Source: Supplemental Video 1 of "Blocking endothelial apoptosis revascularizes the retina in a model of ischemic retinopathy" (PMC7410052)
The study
The authors use oxygen-induced retinopathy in mouse pups, a model of ischemic retinal disease in which high oxygen followed by room air makes the retina hypoxic, and test what endothelial cell (EC) apoptosis does in it by deleting the apoptosis effectors BAK and BAX.

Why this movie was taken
To follow living ECs after the return to room air. Pups were Bak–/– Bax iEC/iEC mTmG (BAK absent everywhere, BAX deleted in ECs by tamoxifen-inducible Cdh5-CreERT2). Cre also switches on membrane-targeted EGFP, which marks ECs; it appears dark on a light background (display apparently inverted). Pups had 48 h of high oxygen from P7, then 12 h of room air; retinas were then explanted, flat-mounted and imaged by confocal microscopy (10x objective) every 30 min for 5 h. Single panel; printed clock is hh:mm, 00:00 being 12 h after return to room air. Black and red arrows are the authors' marks of places to watch. No scale bar is visible in the frames supplied.

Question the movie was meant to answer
What do the labelled ECs do over these 5 h, in shape, position and contact with one another?

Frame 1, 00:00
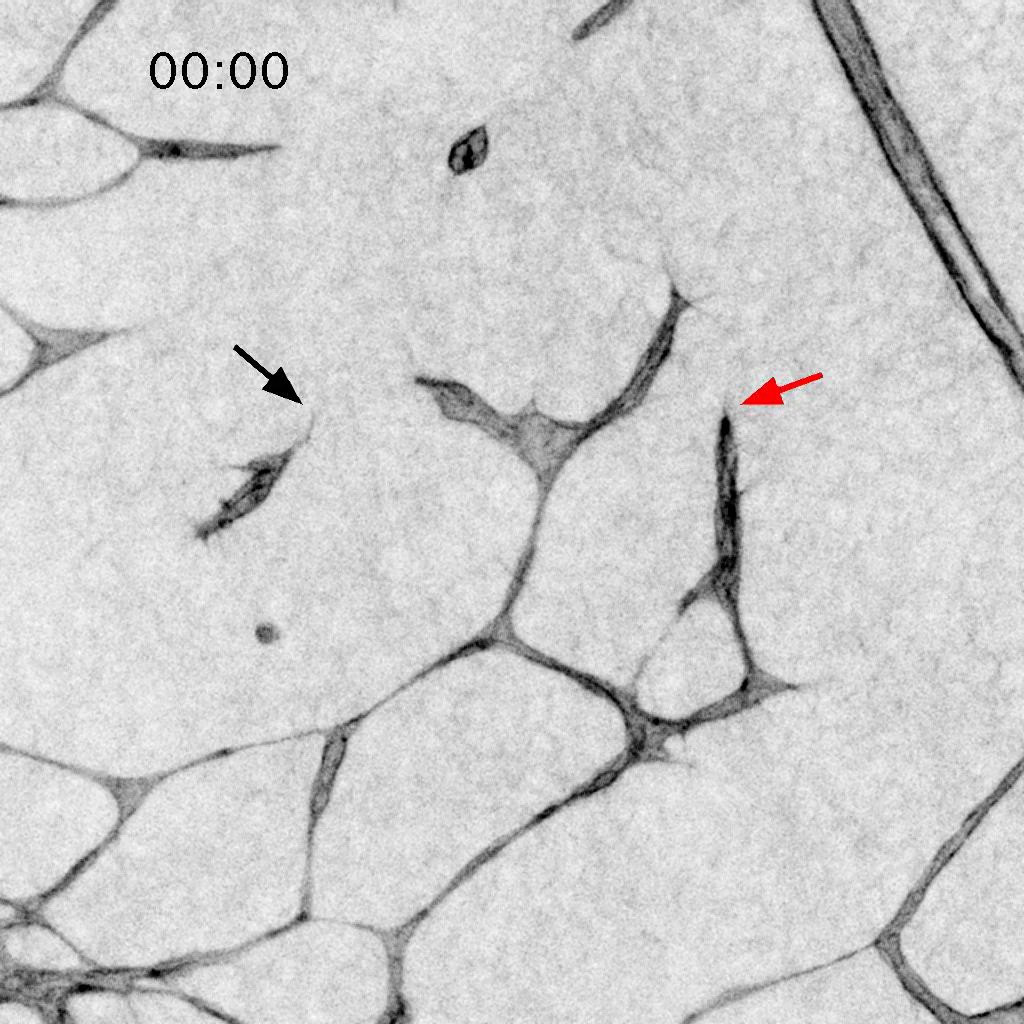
This is the retinal vasculature of a mouse pup, in which ECs normally form a continuous perfused network supported by VEGF from the neural retina. In this model, high oxygen is known to suppress VEGF, so immature capillaries regress and many of their ECs die by apoptosis. In room air the underperfused retina becomes hypoxic, and VEGF rises again. Without BAK and BAX these ECs cannot carry out mitochondrial apoptosis, so the movie asks what ECs that would probably have been lost do once that signal returns.

At 12 h the network is sparse and broken. Membrane EGFP outlines one wide vessel, whose two parallel edges suggest an open lumen, while the capillaries form large meshes joined by threadlike segments that may be collapsed or regressing. Several branches end freely, including the one at the red arrow, and some ends bear fine, filopodia-like processes. Near the black arrow, an elongated EC or small group of ECs lies apart from the network and extends a thin process; another compact fragment and a small round body are also isolated. The elongated, process-bearing shape suggests living, stranded ECs, although connections out of the imaged plane could be missed. One frame cannot distinguish advancing tips from retracting stumps, and EGFP does not report perfusion, which is absent in an explant.

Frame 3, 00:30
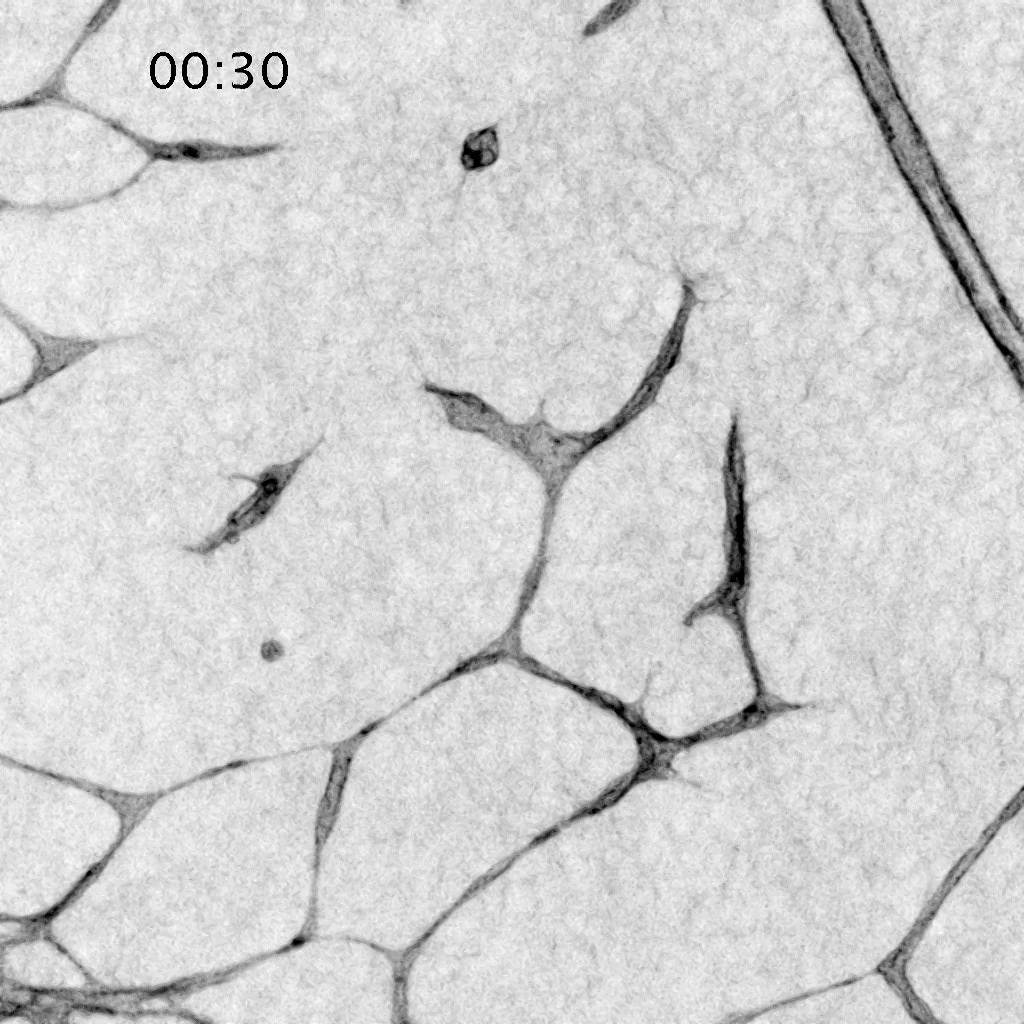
The ECs are alive and motile, and the clearest event is the loss of a contact. Just below the sprout marked earlier by the red arrow, a faint membrane thread had joined its side branch to the nearby network junction, nearly closing a small loop. That thread has now parted: the side branch ends in a short hooked stump, and the junction keeps a fine process pointing into the gap. Retraction of a weak, probably unperfused bridge by actomyosin contraction would fit, as would a failed filopodial contact; tearing as the explant deforms is also possible, since the tissue shifts unevenly.

The stranded EC or EC group stays detached but reshapes. Its formerly curved process is straighter, and its opposite end has drawn out into a finer extension, consistent with exploratory protrusion. The compact fragment has become rounder and remains isolated. The sprout's main tip shows no clear advance beyond tissue movement, so returning VEGF has not yet produced a visible new connection here.

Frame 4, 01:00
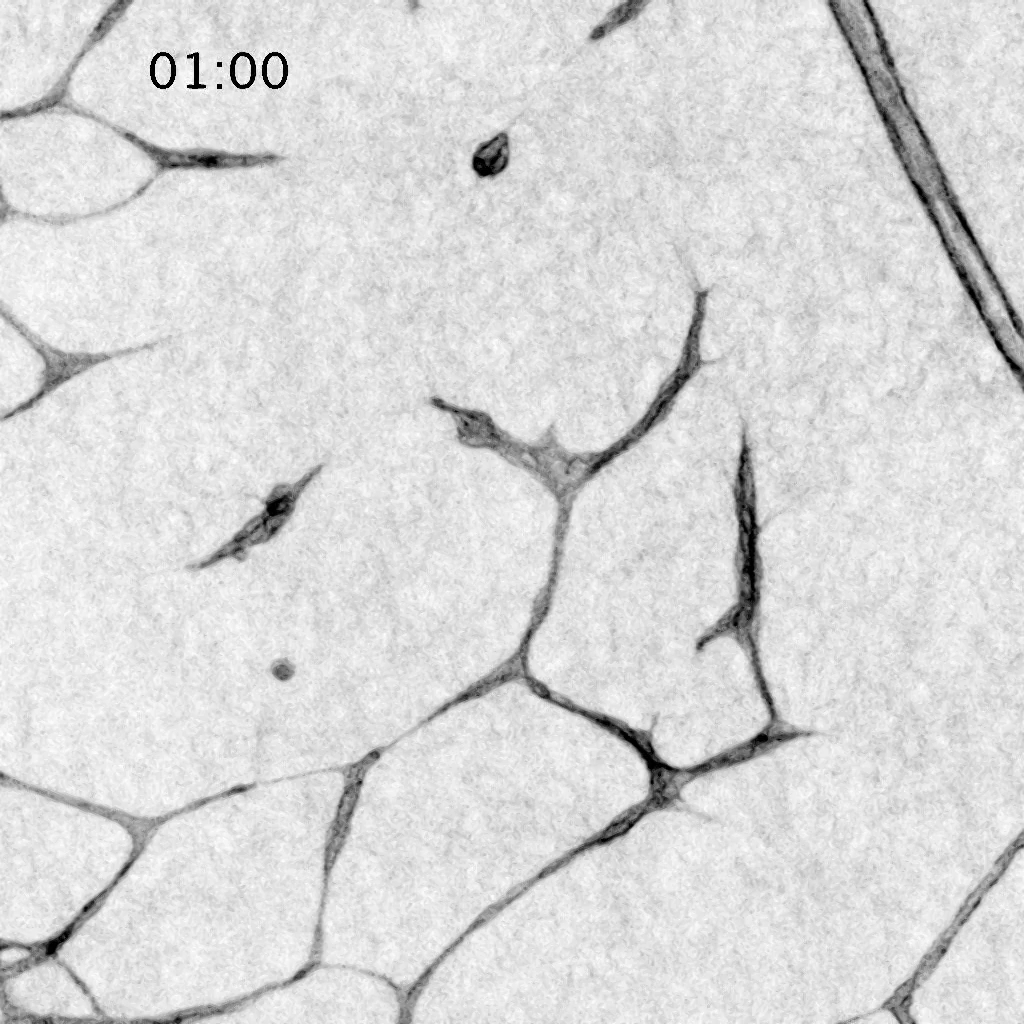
The ECs are probing their surroundings, and protrusions come and go without yet making a secure new contact. The parted bridge has opened wider: the side branch's stump is still blunt and bent, while the opposing process on the junction has shortened to roughly half its length, so the gap has grown by about 40%. This favours withdrawal on the junction side over immediate repair. The red-arrow sprout carries a fine lateral filopodium, but its tip has not clearly advanced beyond the uneven tissue drift.

The stranded EC or EC group has nearly lost its side spike, of which only a faint trace remains, and has become a bipolar spindle, a shape suited to migration along one axis, though it has not clearly travelled. The compact fragment, rounded earlier, is now teardrop-shaped and points toward a free-ended branch, perhaps along a very faint thread. This suggests a living, polarizing cell rather than inert debris. Elsewhere, one branch end has narrowed from a broad sheet, while another sprout's leading process has lengthened and thickened. Such actin-driven exploration would fit returning VEGF, but VEGF signalling is not measured here.

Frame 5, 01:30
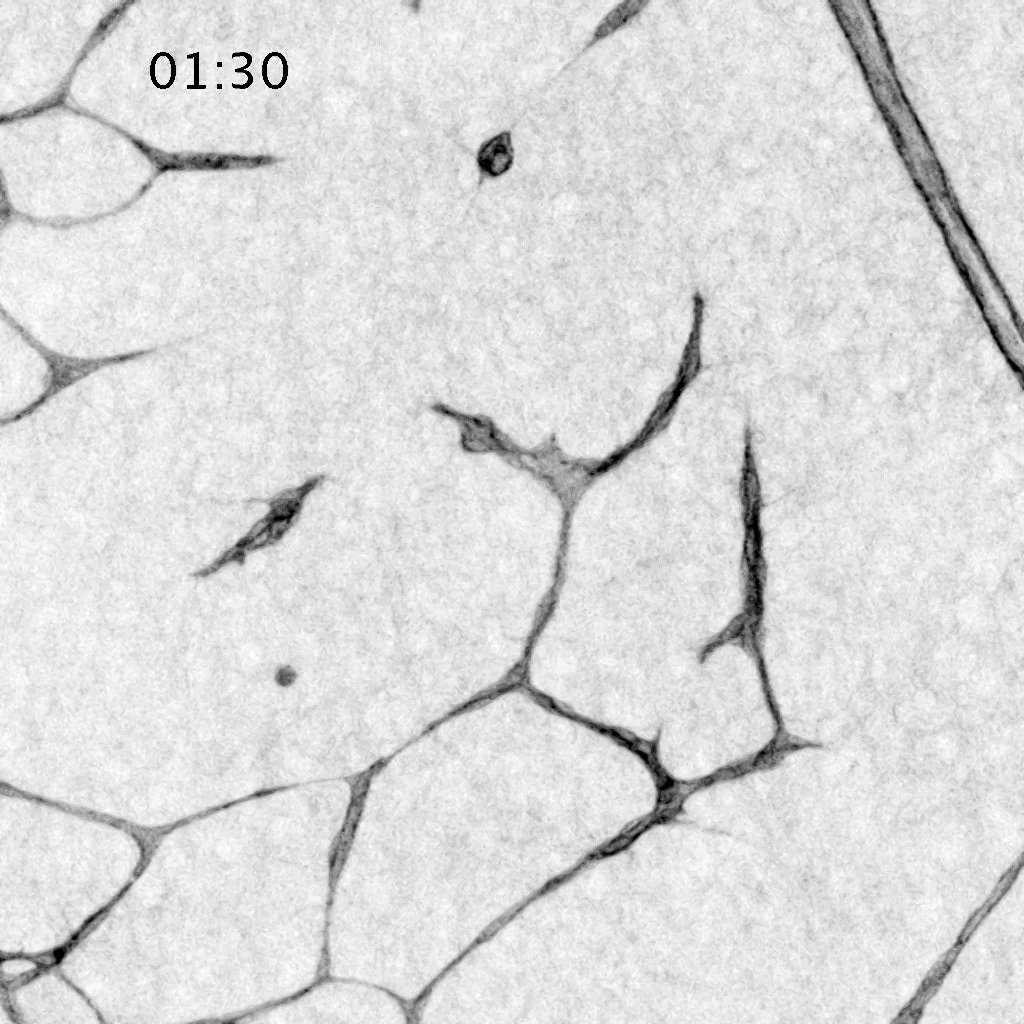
The ECs are remodelling the slender links that already exist, thickening some and thinning another, while new reaches between separated parts remain tentative. In the lower network, two thread-thin bridges that meet at one junction have changed. The one toward the central junction is now thicker and carries more membrane EGFP, and on the other the denser segment has advanced toward the shared junction, leaving a shorter faint gap. This fits EC bodies moving along old bridges, perhaps guided by residual cell processes or basement membrane; a focus shift could contribute. Beyond the next junction, however, a link has pinched to a near-break, its EGFP falling to about half at one narrow point. That could be two ECs drawing apart, or an unlabelled process crossing in front.

The free branch facing the compact EC fragment has sharpened from a blunt end into a fine process aimed at it, and the fragment has put out a thin process on its far side. A faint thread may span the gap, but stable contact is not established. The stranded spindle stays isolated and about the same length, and a lateral filopodium has re-formed where its side spike had been, so it is still probing rather than clearly migrating. The parted bridge remains open, although the junction's spike has regrown slightly.

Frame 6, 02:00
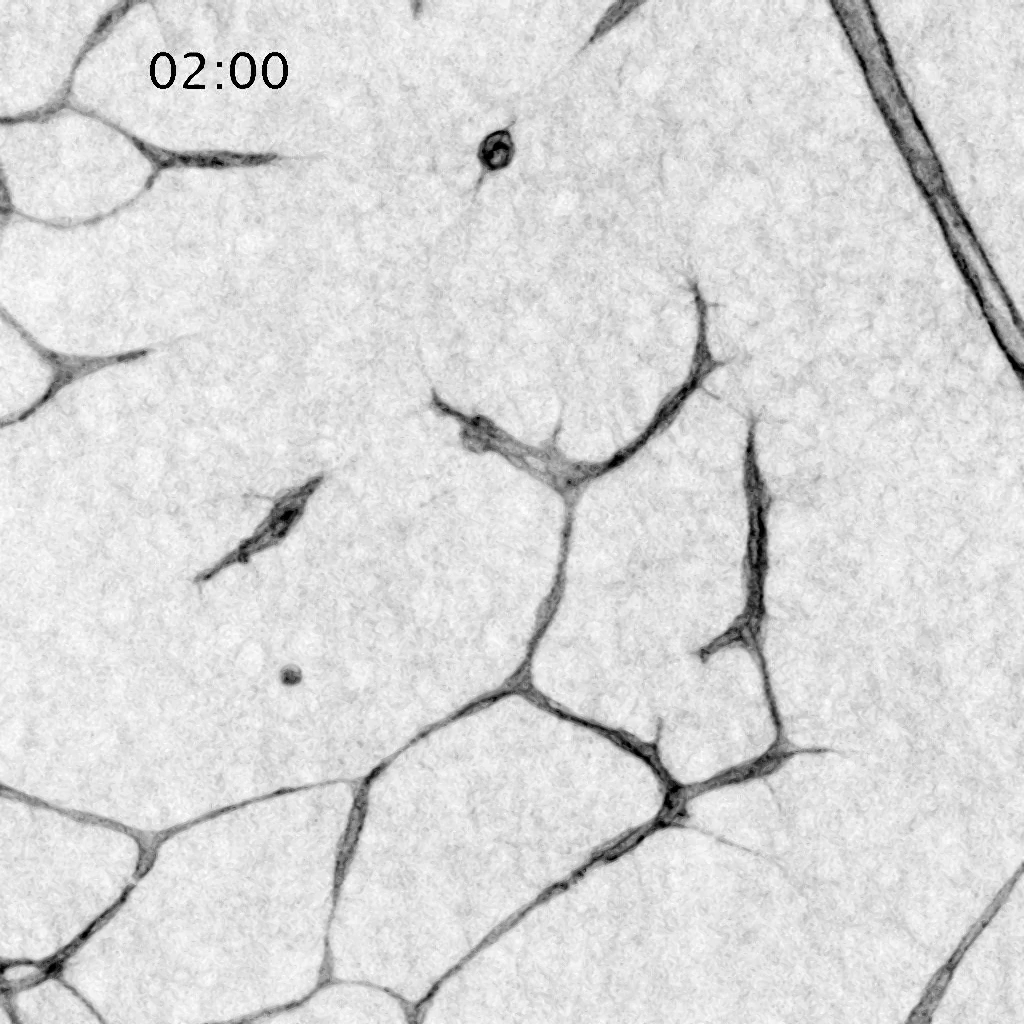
The ECs are extending more filopodia, and two neighbouring free sprouts are now reaching toward each other. The curved sprout has put out several fine processes at its tip and bend. One points at the tip of the red-arrow sprout, which bears fine extensions of its own, and a very faint thread may cross the gap. This could be the first filopodial touch that precedes sprout fusion, but neither EC body has crossed and a stable junction is not shown.

Long filopodia from the junctions near the red-arrow sprout's base have also lengthened into avascular tissue, a tip-cell-like behaviour that would fit VEGF guidance. In the lower network, the previously faint end of one bridge is now more continuous with its junction, supporting reinforcement of that old link, but the pinched link beyond the next junction is still at a near-break, so reinforcement is not general.

The compact EC fragment has rounded again but keeps fine processes on opposite sides, so it is probing rather than steadily migrating. The stranded spindle remains isolated and nearly stationary, and the parted bridge is still open.

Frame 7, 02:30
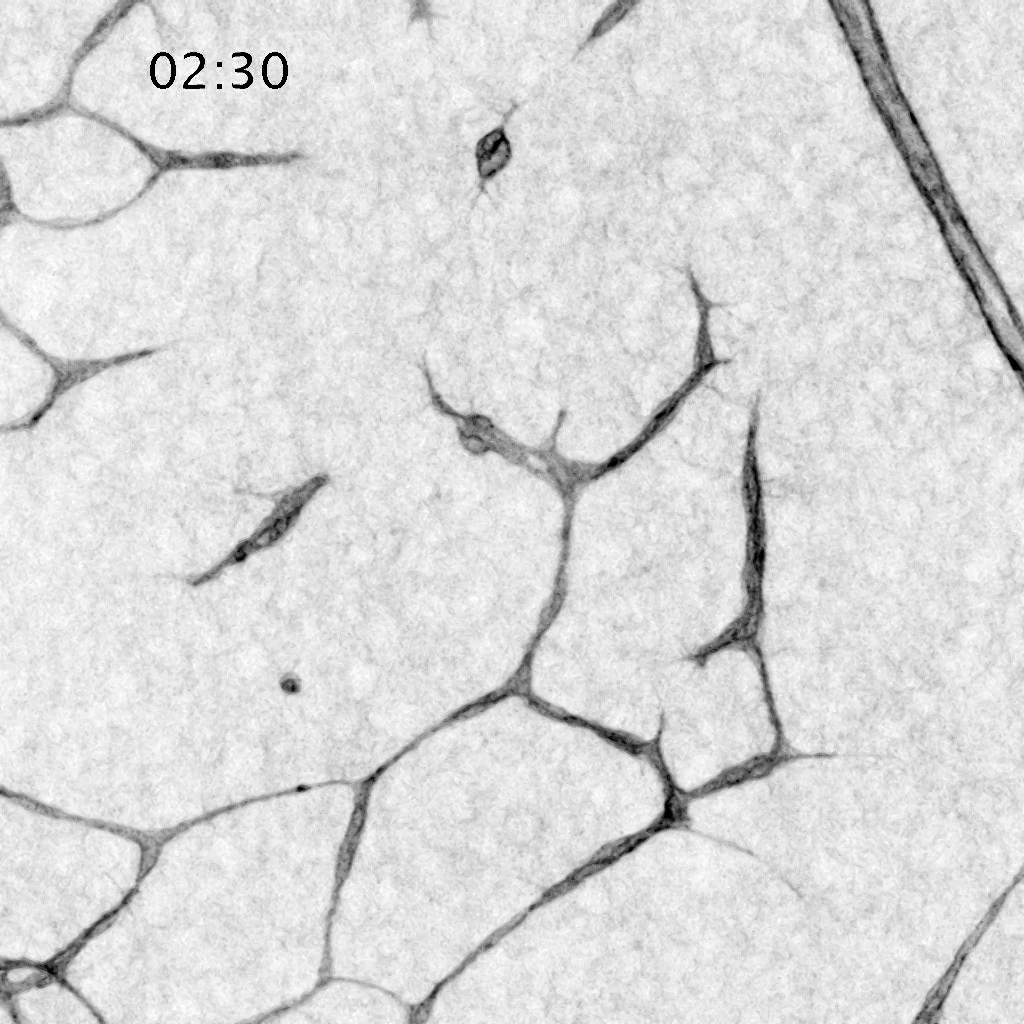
The ECs are now lengthening sprouts across much of the field, and the parted bridge has begun to be probed from both sides. The side branch's blunt stump has sprouted fine filopodia toward the gap, while the junction's spike opposite has lengthened. This weakens the earlier reading of simple withdrawal, though the two sides have not met.

The red-arrow sprout's tip has extended into a finer point, and the fine thread from just below the curved sprout's bend toward it is more distinct than before. This looks like a filopodial touch, but the thread has not thickened and no secure junction is visible. The opposite arm of that branch has drawn out a longer leading process, and a sprout in the far network has advanced, with its body thickening behind the tip. Extension at several separate ends suggests a shared guidance cue, probably VEGF, more than local tissue drift.

The compact EC fragment has changed from round to lemon-shaped, with branched filopodia at both poles, so it is polarizing again. The stranded spindle is slightly longer and straighter, yet both remain isolated.

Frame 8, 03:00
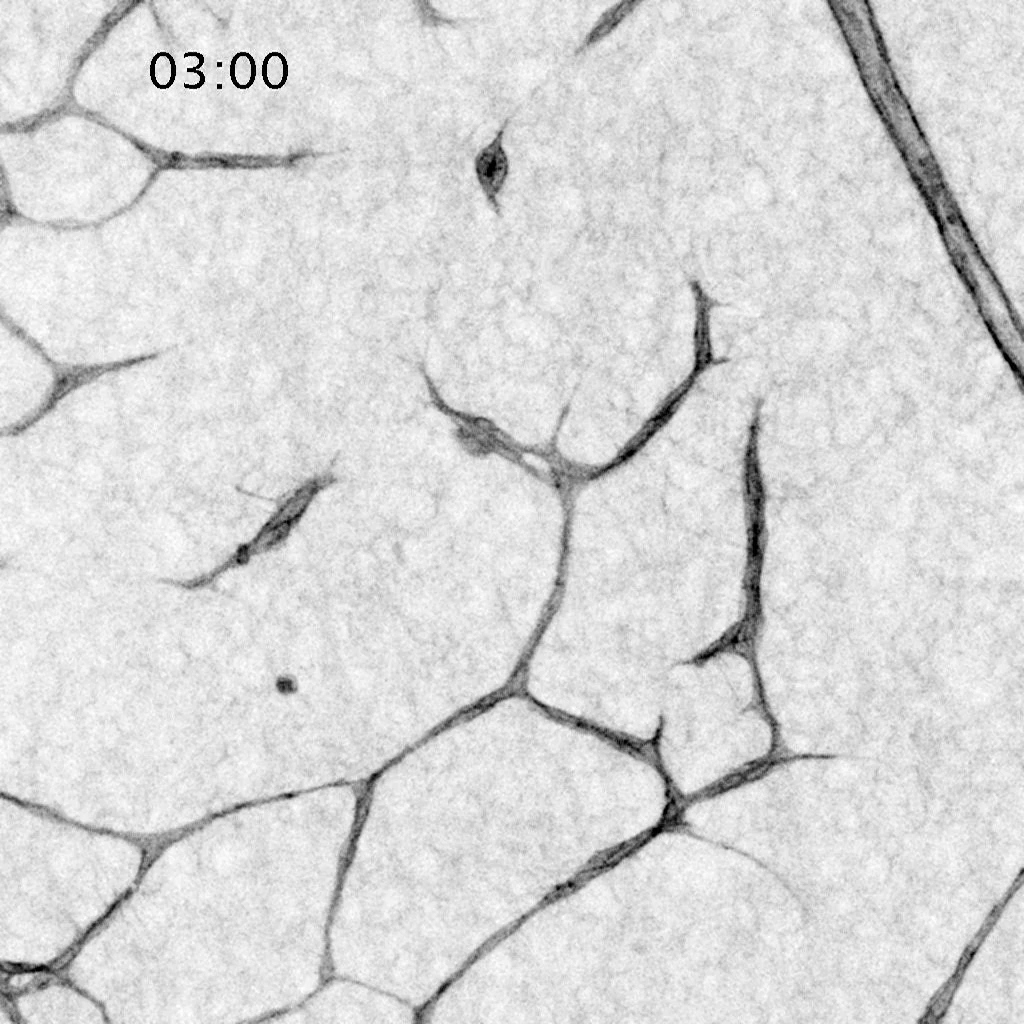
The ECs keep pushing cell body into existing processes, but contacts between neighbours are still failing to stabilise. The fine thread reaching from the curved sprout's bend toward the red-arrow sprout's tip is no longer visible, which weakens the earlier suggestion of imminent fusion. The curved sprout's slender tip has shortened and blunted while the segment behind it has thickened, as if EC body were moving up behind a retracting filopodium. The red-arrow tip has not clearly advanced.

The side branch's stump has sharpened to a point, and fine filopodia now arise nearby on the slender stalk, but the gap stays open.

The isolated ECs are elongating more decisively. The compact fragment's wispy, branched filopodia have become stouter tapered processes at both poles, and the stranded spindle has lengthened its far process and put new fine processes on the other end. Both look alive and polarized, with probable actin-driven protrusion, but neither has joined the network.

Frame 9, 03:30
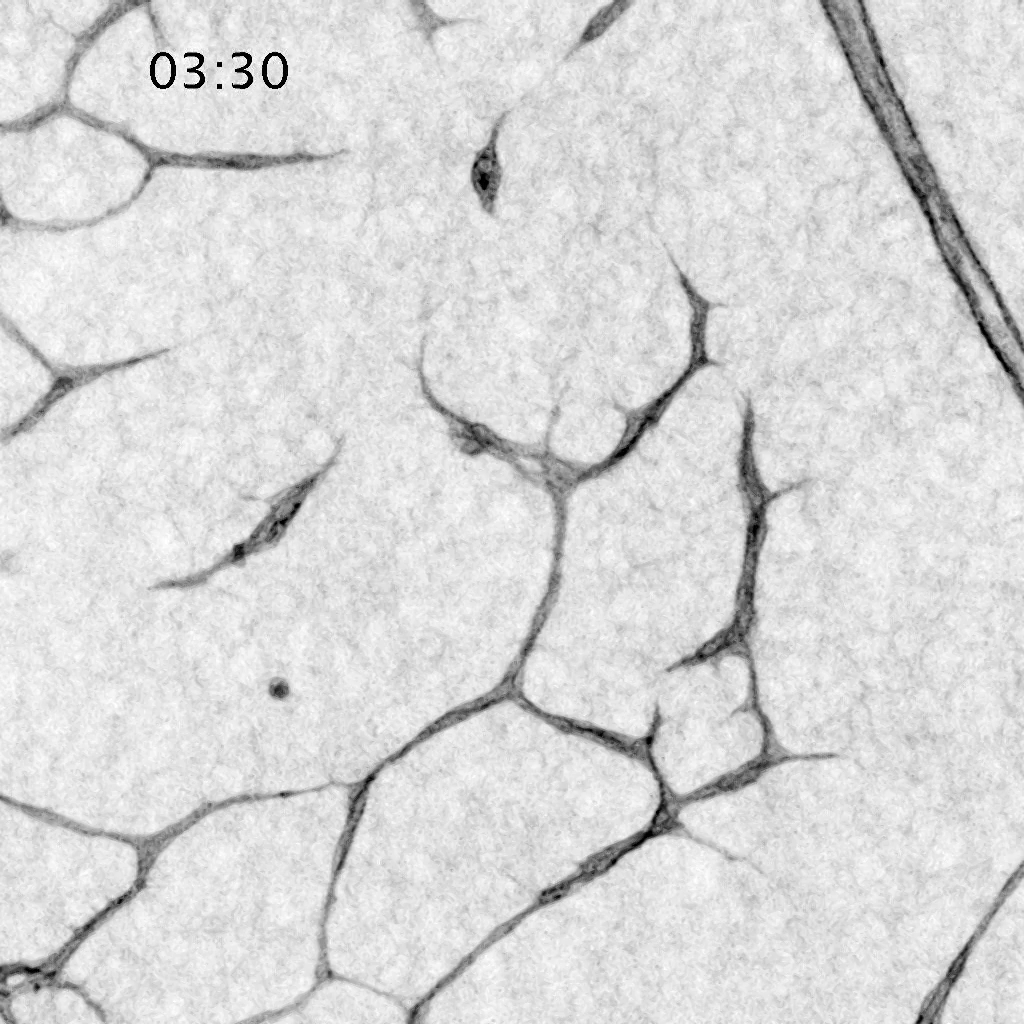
The ECs are re-extending and branching, so the retraction at 03:00 was only a pause. The curved sprout's blunted tip has grown a new tapered process, angled away from the red-arrow sprout, and its shaft has put out a broad lateral protrusion. The red-arrow sprout has also formed a side process, pointing toward the wide vessel. New protrusions along the shafts suggest that tip-like activity is not confined to one leading end, probably through local actin assembly under guidance cues such as VEGF.

Two weak places are being rebuilt. The parted bridge's gap has narrowed by about a third: the side branch's tip has advanced beyond tissue drift and the junction's spike is slightly longer, which favours repair, though they do not touch. In the lower network, the link that had pinched to a near-break at 01:30 is now filled by membrane label, consistent with EC processes or cell body closing over the weak point. Not every reach persists, since the long filopodium from the lower junction has shortened.

The stranded spindle has replaced its wispy end with one tapered process and keeps a stout opposite process, suggesting firmer bipolar polarity. It and the compact fragment remain isolated.

